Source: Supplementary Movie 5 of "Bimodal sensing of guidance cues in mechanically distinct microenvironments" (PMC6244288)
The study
The authors print thin lines of type-I collagen on polyacrylamide gels of defined stiffness and film how human breast carcinoma cells respond to the lines, with and without drugs that act on the cytoskeleton.

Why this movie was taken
It shows MDA-MB-468 cells on a soft gel (G' = 2.3 kPa) carrying an orthogonal collagen grid, in 50 µM blebbistatin, which inhibits myosin II contractility. For these assays drugs were added 5-10 min before cells met the pattern and kept on throughout. Both panels show the same field in transmitted light; the left adds the grid in red (collagen lines), the right is without the overlay. The cells appear to carry no fluorescent label. Lines are 1 µm wide with a 15 µm pitch, which serves as a scale. The printed clock (hours:minutes) runs from 00:00 to 01:47 over 108 frames, so about 1 min per frame; the methods state 2 min for live imaging in general.

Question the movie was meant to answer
When myosin II is inhibited, what shape do cells take on a soft two-directional collagen grid, and how do their edges and position change over time relative to the lines?

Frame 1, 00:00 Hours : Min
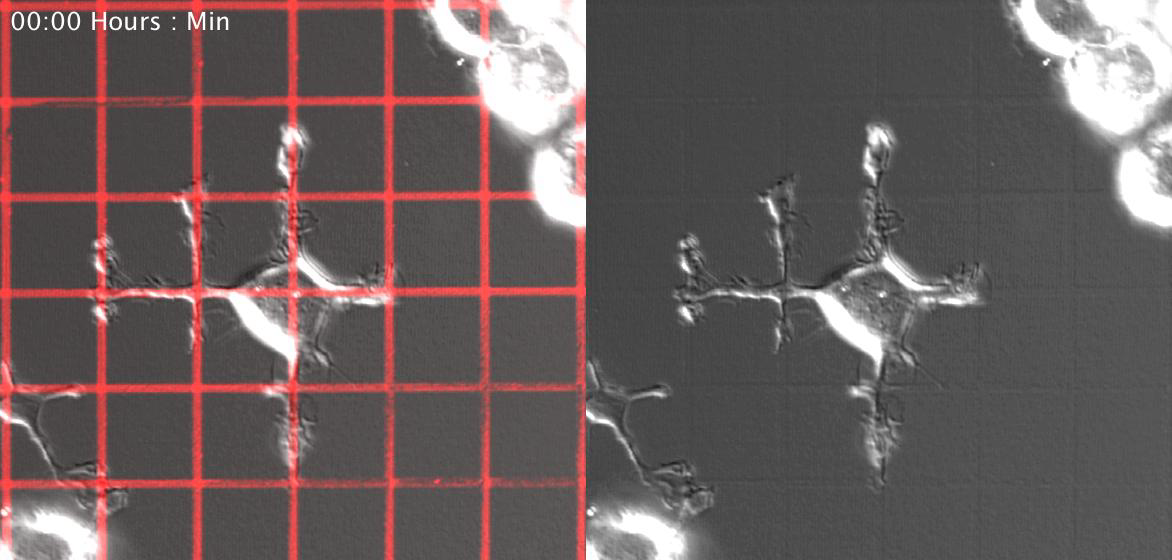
An MDA-MB-468 carcinoma cell can hold on only where collagen is printed, because bare polyacrylamide gives its integrins nothing to bind. In adherent cells generally, branched actin assembly pushes the membrane forward, integrins anchor it, and myosin II pulls on the actin network, tensing the cortex, retracting extensions and loading adhesions against the substrate. Blebbistatin removes much of that pull while leaving actin polymerization able to run, so the experiment asks what shape protrusion and adhesion produce when contraction is weak on a soft gel.

The central cell is already extensively spread and branched. Its body sits over one crossing and sends arms along the lines in all four directions. The longest reaches about two pitches (30 µm) and gives off side branches at both crossings it meets, so its protrusions can follow either direction of collagen. The arms are thin but end in irregular, ruffled tips, probably sites of active actin assembly; motion will have to confirm that. Smooth, inward-curving edges bridge the arms near the body, suggesting that membrane and residual cortical tension still draw in the unattached edge. A neighbour is similarly branched, whereas the clustered cells nearby remain rounded and thick, so spreading differs between cells under the same drug.

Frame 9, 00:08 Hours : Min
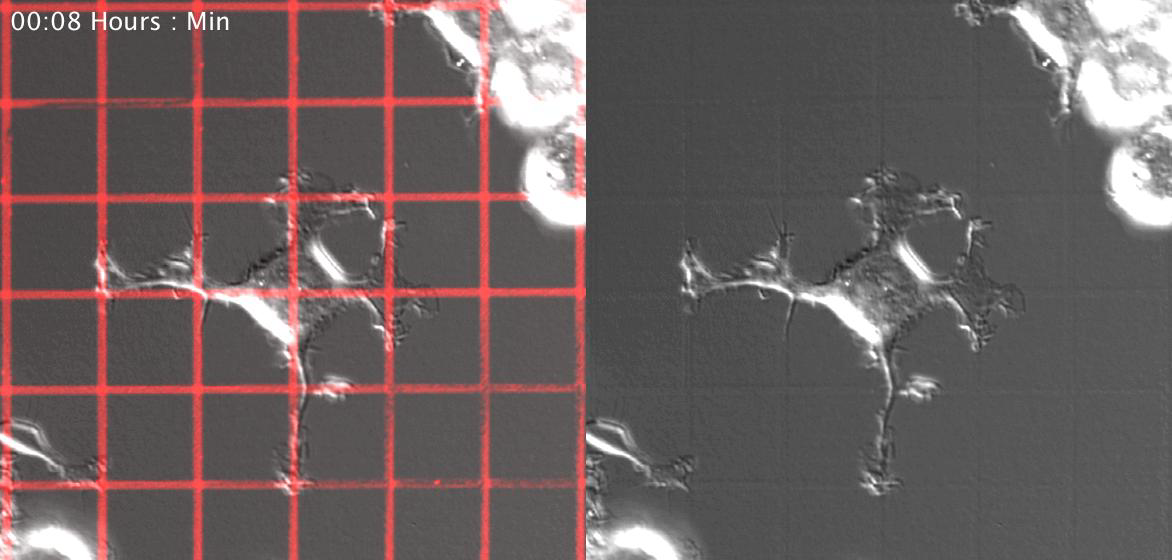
The cell redistributes its protrusions among collagen lines within minutes, withdrawing from some while growing along others. One arm first shortens by about half a pitch to its crossing, then turns and spreads sideways along the perpendicular line, covering most of a pitch in 3-4 min. The adjacent arm, nearest the cluster, forks at its own crossing, and by 00:07 the two branches appear to meet around one square; by 00:08 a gap separates them, so any join was brief. The ruffled tips are indeed active, consistent with actin-driven growth guided by adhesion at crossings.

The opposite long arm loses much of its side branch, leaving thin retraction fibres. This arm and the lower one now bow off their lines between attachments, suggesting local adhesion loss under sideways tension. Retraction therefore persists in blebbistatin, perhaps through membrane tension, actin disassembly or residual myosin activity. The body shifts only slightly toward the growing side. The cluster is not uniformly rounded, as I implied: one of its cells now extends branches along lines.

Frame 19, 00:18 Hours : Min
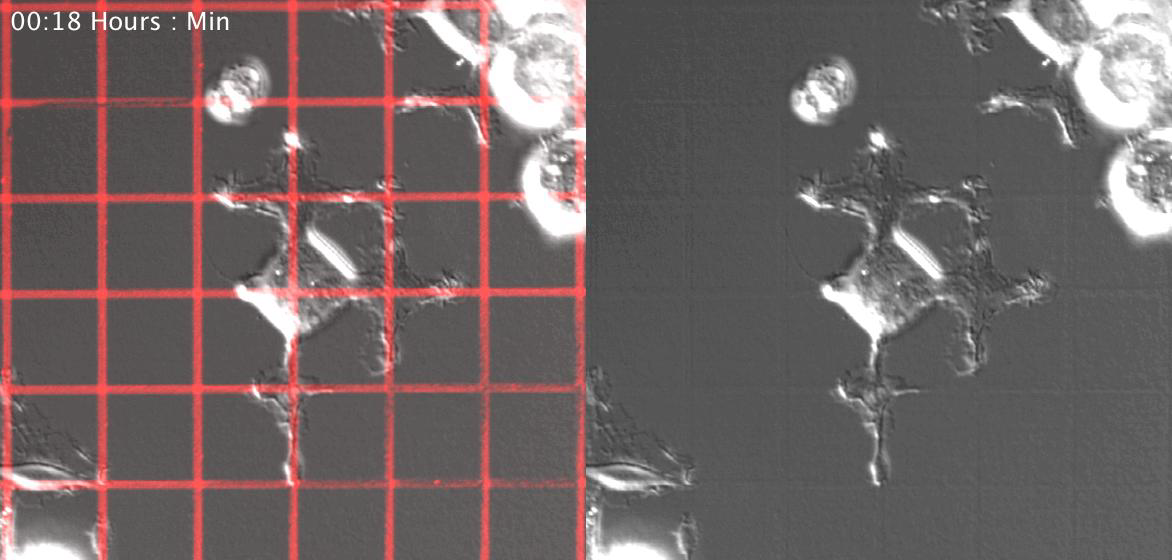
The cell becomes lopsided as one long arm fails while the others spread. That arm first loses its side branches and slowly releases its tip. After 00:15 it collapses at roughly 6 µm/min into a thick corner of the body by 00:18. This slow-then-fast course suggests that the last adhesions gave way and membrane tension, perhaps with residual myosin activity, pulled in the slack. The body still sits over its crossing, so losing the arm did not propel it.

Meanwhile the arm nearest the cluster becomes a cross, extending about half a pitch past its crossing and sending branches both ways. One branch rejoins the neighbouring arm by about 00:10, enclosing a collagen-free square. The earlier join was brief, but this one persists to 00:18, probably because both sides are anchored on lines. The lower arm has straightened back onto its line, so its bowing was reversible. A cluster cell also extends along collagen, and a small round cell or fragment, probably settling from the medium, appears nearby.

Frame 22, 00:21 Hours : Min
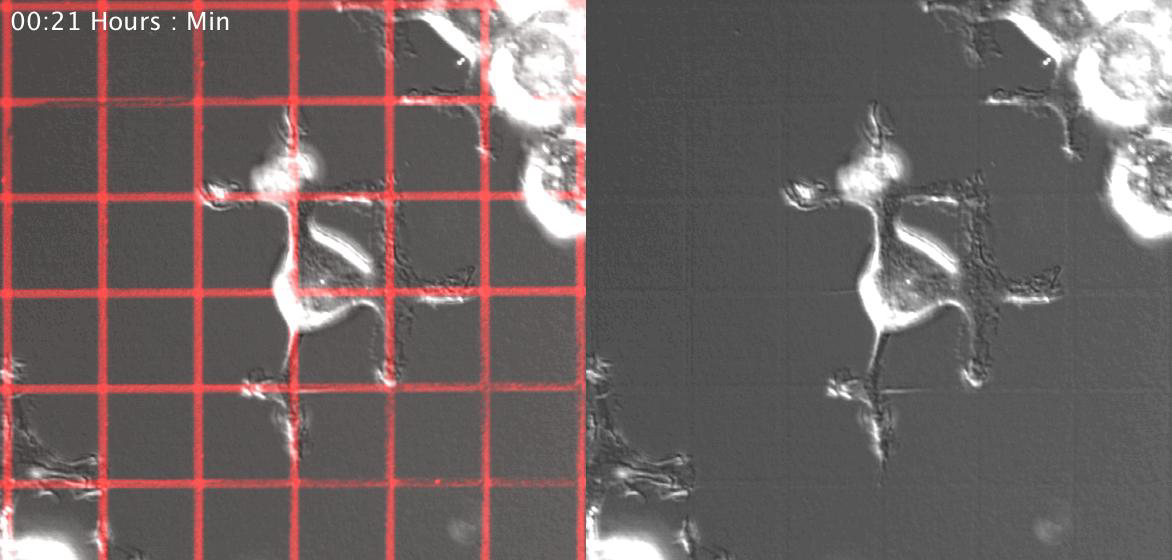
The cell now converts its lopsided shape into a small body shift toward its spread side. The thick corner left by the failed arm retracts about 5 µm in three minutes, slower than the arm's collapse, and rounds into a smooth edge trailing a faint retraction fibre. On the opposite side, the body edge facing the enclosed square changes from straight to slightly bulging into it. Cytoplasm displaced from the retracting corner probably pushes that edge outward over collagen-free gel, so tension alone no longer sets its shape.

Several protrusions keep to collagen and gain a few micrometres, with the far arm and its side branch reaching or nearing the next crossings. The broad tip nearest the cluster narrows back onto its line. The lower arm shortens slightly, while the ring around the square persists. The neighbouring cell also loses webbing between lines.

The small round object jumped about a pitch within a minute, then stayed over the far arm, out of focus; it is probably loose material resting above it.

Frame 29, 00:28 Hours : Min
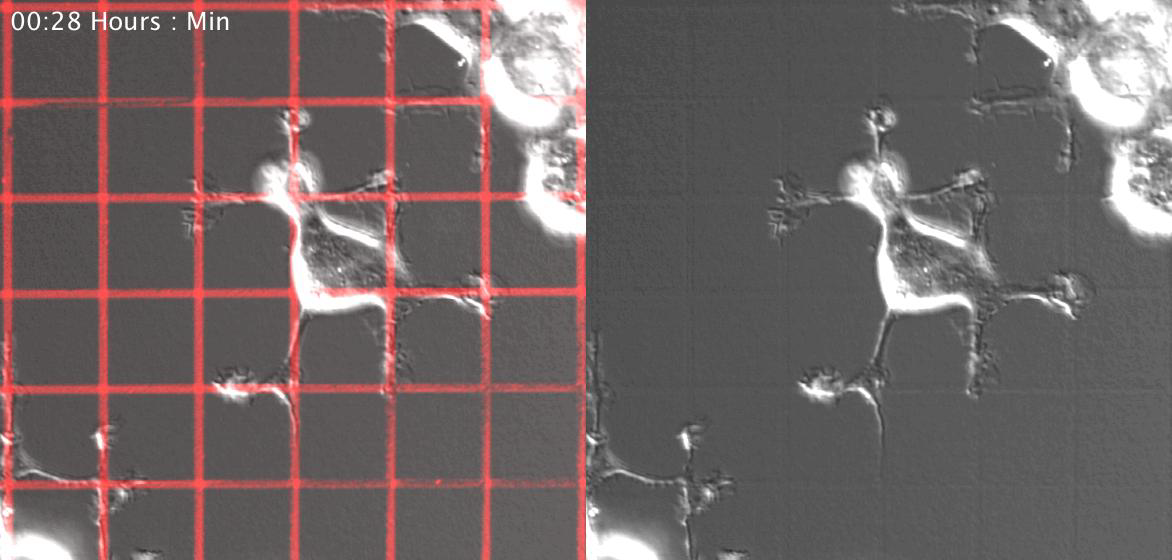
The cell is shifting its body off a crossing and into the neighbouring collagen-free square, where the lines beside it can support it. The old trailing corner draws in another 3 µm or so over seven minutes, more slowly than before, and its bulge flattens into an edge along the line. The opposite edge advances a similar distance into the enclosed square, supporting cytoplasmic displacement, though slow pulling by the ring's adhesions could contribute. The ring's outer sides thin, and one bows off its line.

Protrusions again switch direction at crossings. The lower arm's forward branch thins to a retraction fibre from about 00:24 while its side branch lengthens by 4-5 µm. The side branch of the far arm reaches the next crossing and by 00:26 spreads both ways into a T. Arms become thin stalks with ruffled tips, so actin-driven exploration probably concentrates at their ends while membrane tension narrows the shafts.

The round object on the far arm slides 3-4 µm toward the body from about 00:24, stopping at the arm's crossing. Rearward actin flow could be carrying it: in fibroblasts, beads on lamellipodia still move rearward in blebbistatin (PMC5299216). The neighbour also trades webbing for a thin arm with a cross-shaped tip.

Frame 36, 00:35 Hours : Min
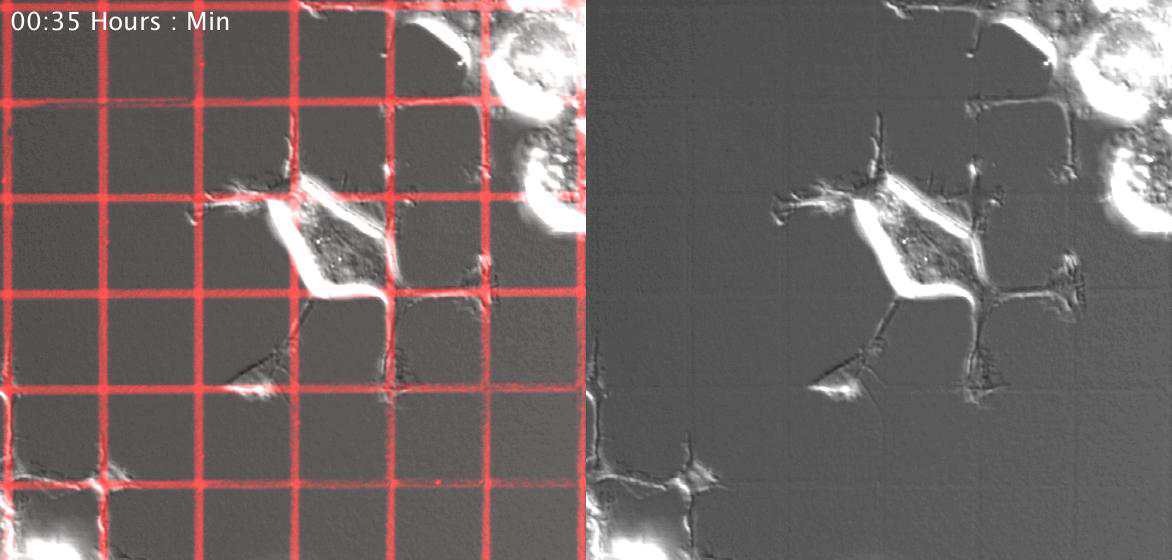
The cell pulls its body into a taut diamond slung diagonally between two opposite crossings, and the round object becomes part of its outline. From 00:28 this object slides another 3 µm or so toward the body, the body edges extend around it, and by 00:34 it has no separate outline, leaving mottled material inside that corner. The cell may have taken it up, fused with it or spread around it; transmitted light cannot tell. The body outline grows by roughly a third, part of which may come from the object. Meanwhile the body edge advances into the enclosed space until it meets the ring's outer side. The ring thus closes by 00:34-00:35 through body spreading, leaving a cross-shaped protrusion at its far crossing. The opposite lower corner draws in another 2-3 µm, and its edge now cuts obliquely across the line.

The lower arm releases its crossing from about 00:32 and straightens over bare gel toward its side-branch tip, which stays attached and widens into a triangular pad. This shortcut supports tension along the arm despite blebbistatin, carried by membrane or residual actomyosin. Other tips keep exploring crossings, while the neighbour's cross-shaped tip compacts into a star and the cluster cell's branch thins onto its lines.

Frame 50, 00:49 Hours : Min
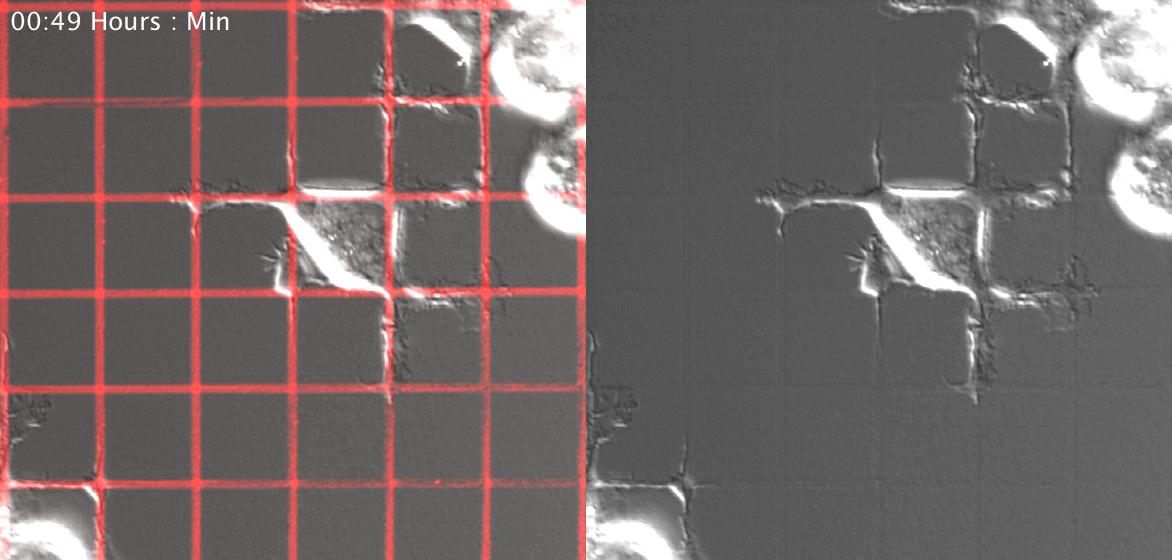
The cell converts its diamond into a triangle occupying half a grid square, gaining a third crossing as a corner support. The diamond was therefore transient. From about 00:37 the unattached edge facing the cluster bulges outward, reaches the crossing by 00:42, then flattens along the collagen by 00:47. Two edges now follow lines, while the long edge spans bare gel diagonally, probably held straight by membrane and residual cortical tension. The body moves only a few micrometres.

Support also shifts at the rear. The lower arm's pad loses its hold, rounds into a bulb by 00:40 and draws back at about 2 µm/min, slower than the earlier collapse. It stops at the nearest crossing and by 00:49 sprouts fine protrusions, so retracted material is probably reused where adhesion is available.

From the newly gained corner, arms grow along both lines. They meet, or nearly meet, the cluster cell's branches, outlining a square between the cells; the image cannot show whether they form junctions.

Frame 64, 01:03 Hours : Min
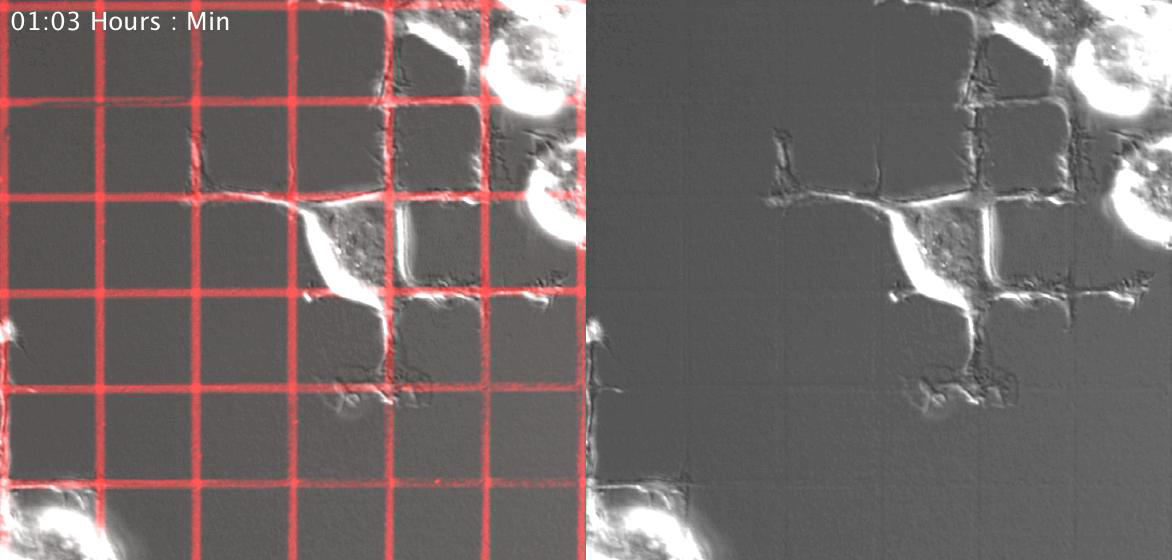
The cell gives up its triangle, drawing its body in against one line while its arm tips keep exploring. The retracted rear remnant merges into the body by 00:56. The long diagonal edge then bows outward, probably as this cytoplasm is taken in. A new protrusion leaves the lower body edge at about 00:56 and grows back along the collagen almost to the vacated crossing, so local retraction does not prevent renewed protrusion there.

The body also pulls away from its crossing at the base of the long arm: the corner narrows into a stalk that cuts slightly off the line, while the opposite edge stays on collagen. Tension therefore still reshapes the body under blebbistatin.

Tips branch before selecting a path. One forms a ruffled cross by 00:56, then thins its side branches and advances about 10 µm past the crossing. The long arm's tip turns about 10 µm along the perpendicular line, and the lower arm spreads into a T with lobes over bare gel. The square shared with the cluster persists, whereas the neighbour loses its corner arm by 01:03.

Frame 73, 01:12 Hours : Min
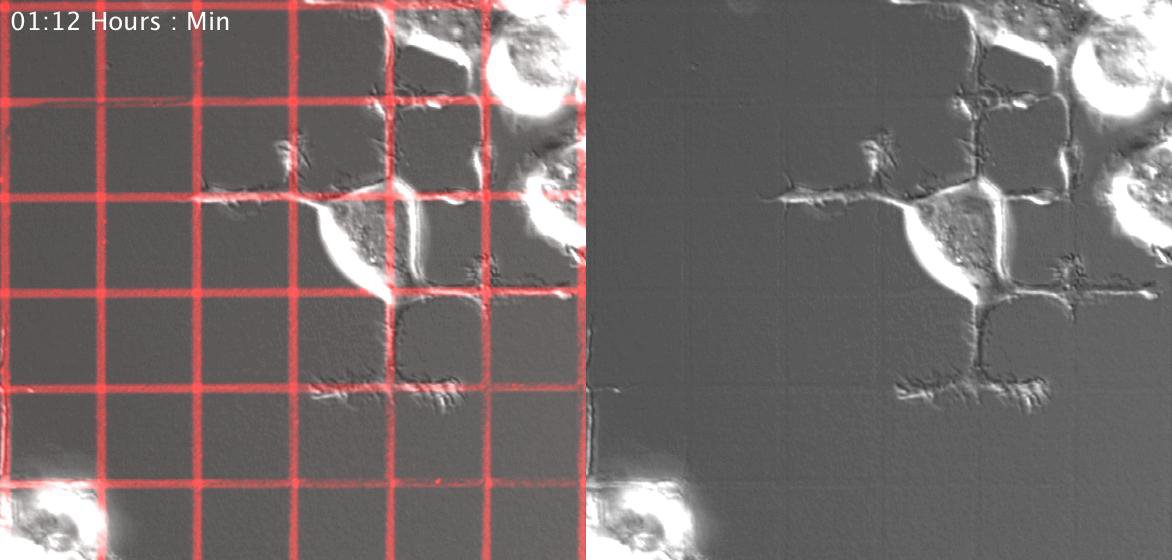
The cell edges its body toward its better-anchored side while its protrusions switch lines again. The short rear protrusion that regrew after 00:56 is reabsorbed by about 01:08, so renewed growth there did not create lasting support. The adjacent free edge becomes one smooth outward curve. Both it and the opposite edge shift about 2 µm toward the cluster, and the opposite edge now bulges over bare gel. Cytoplasm probably redistributes as rear support is lost, with the front arms' adhesions resisting being drawn back.

The long arm withdraws its perpendicular tip branch by 01:12. Meanwhile a ruffled branch regrows at its nearer crossing, from about 01:06, where only a thin fibre remained. Retraction fibres may therefore preserve adhesive tracks for renewed actin growth. The lower arm's lobes leave bare gel and gather into a fringed T about 24 µm across, favouring exploration followed by adhesive selection. The shared square persists, with a swelling on its cluster side, while the neighbour becomes more compact.

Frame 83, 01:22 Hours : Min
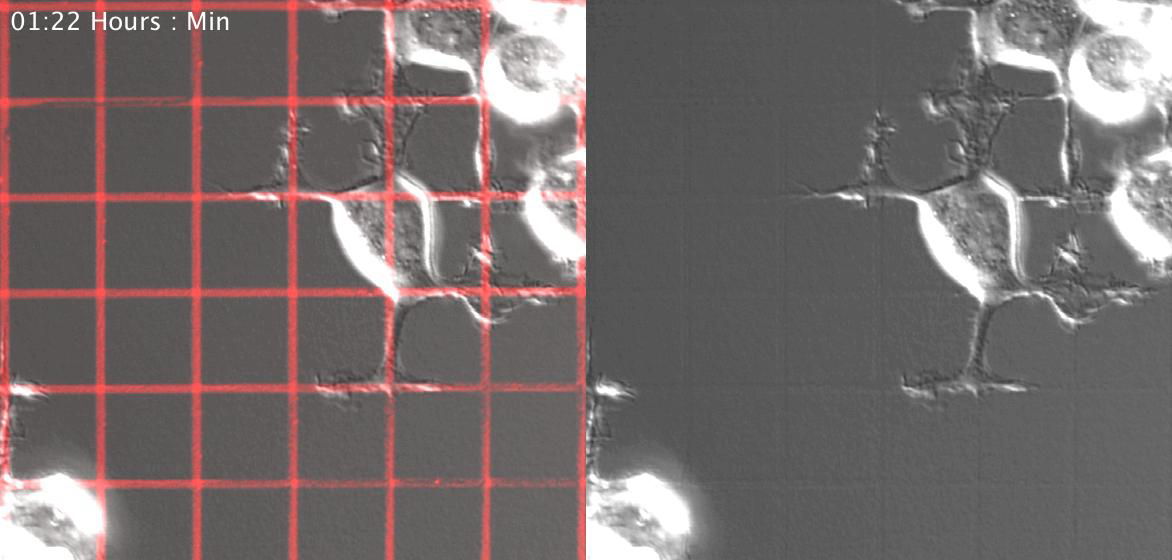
The cell keeps edging toward the cluster, probably because adhesion and protrusion are renewed on that side while support on the far side weakens. The long arm's thick tip draws back about 8 µm toward its nearer crossing, leaving a thin fibre, while the regrown branch there gains about 4 µm. Both long body edges shift another 2 µm or so, and the cluster-facing edge bulges farther over bare gel.

Protrusions facing the cluster broaden. From about 01:15 the upper arm ruffles along its shaft, and by 01:22 a webbed sheet fills its crossing, with a strand cutting the shared square's corner. A cluster cell's process runs into the same crossing, so part of the sheet may be its own. The arm below also widens, dipping off its line between attachments. Actin activity is therefore probably not confined to arm tips, as I suggested; shafts can become protrusive too.

Another cluster cell sends a protrusion from about 01:17, reaching the shared square's corner by 01:22. The lower T loses its fringe and shortens slightly, while the neighbour regrows a ruffled arm to its crossing.

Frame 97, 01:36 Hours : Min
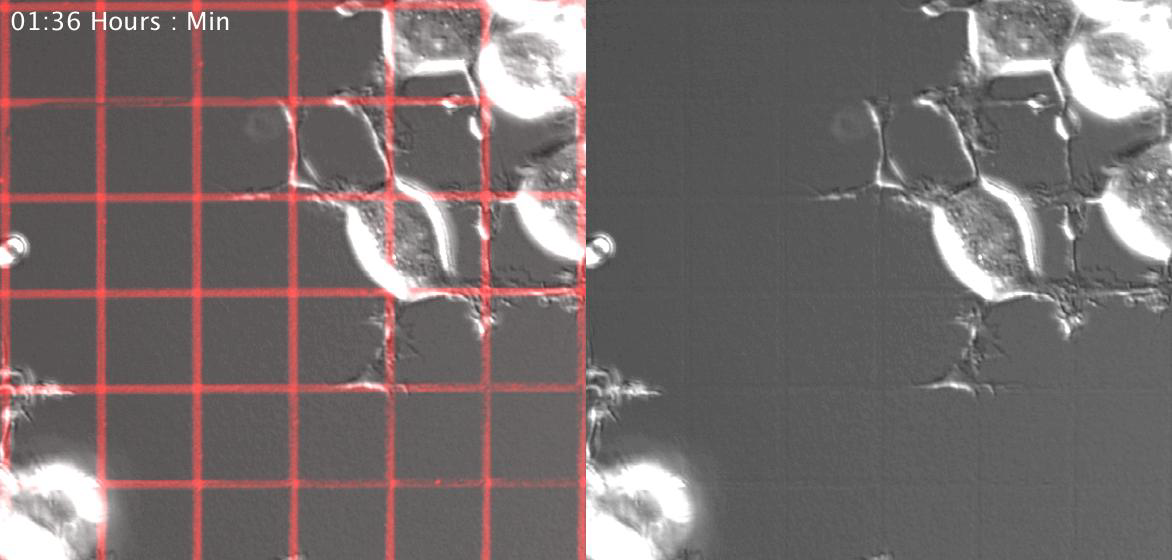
The cell builds temporary bridges across the grid while its body creeps about 2 µm more toward the cluster, mostly before 01:30, then almost stops. Far-side support did not simply weaken, as I suggested: the regrown branch reaches the next crossing by 01:27, then meets or nearly meets the upper arm's side branch around a collagen-free square. By 01:36 that connection has opened and the upper arm has peeled off its line to cut the square's corner, so tension outlasts local adhesion.

The broad webs are short-lived. The upper sheet collapses into thin strands by 01:27, probably as actin ruffles disassemble and membrane is drawn onto adhesive lines. The lower of the two cluster-facing arms straightens onto collagen, and an upward branch forms a longer-lasting bridge beside the body.

As strands thin, swellings appear; one withdraws about 5 µm toward the cluster from 01:31, probably carrying surplus membrane and cytoplasm. The lower T shrinks to a small pad while its shaft sprouts ruffles, again placing protrusive activity away from tips. The neighbour's arm spreads along its crossing.

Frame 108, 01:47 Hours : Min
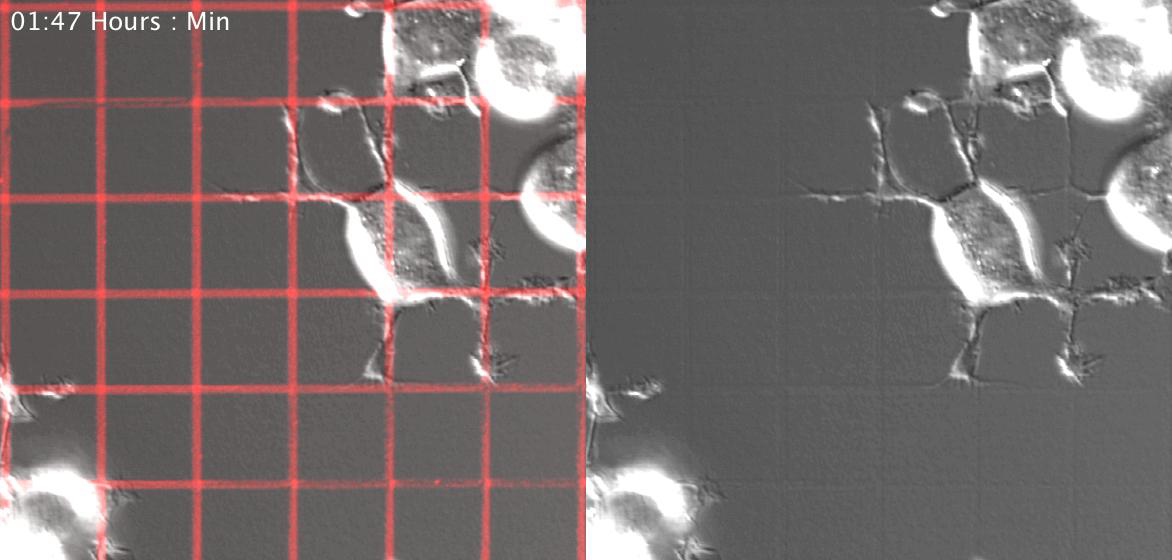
The cell holds its body in place while protrusions keep turning over around it. Its far-side edge flattens slightly, but the body's creep toward the cluster does not resume and both long edges stay within about half a micrometre, so exploration need not produce displacement when support remains on several sides.

The clearest growth is the branch below the cluster-side crossing: from 01:40 its ruffled tip swings sideways over bare gel, then gathers onto the line by 01:45, gaining about 6 µm and nearly reaching the next crossing. This fits actin pushing membrane outward, with collagen adhesion deciding what lasts.

The upper side branch again meets or nearly meets the regrown branch around 01:42-01:45, then withdraws into a rounded tip. The bridge beside the body loses its swelling and thins, the neighbouring cluster cell's ruffled protrusion becomes a fine strand, and the lower arm smooths into a stalk. The neighbour starts a new ruffled protrusion. Under blebbistatin, then, these cells stay branched and dynamic through the final frame, with residual tension probably remodelling their arms.

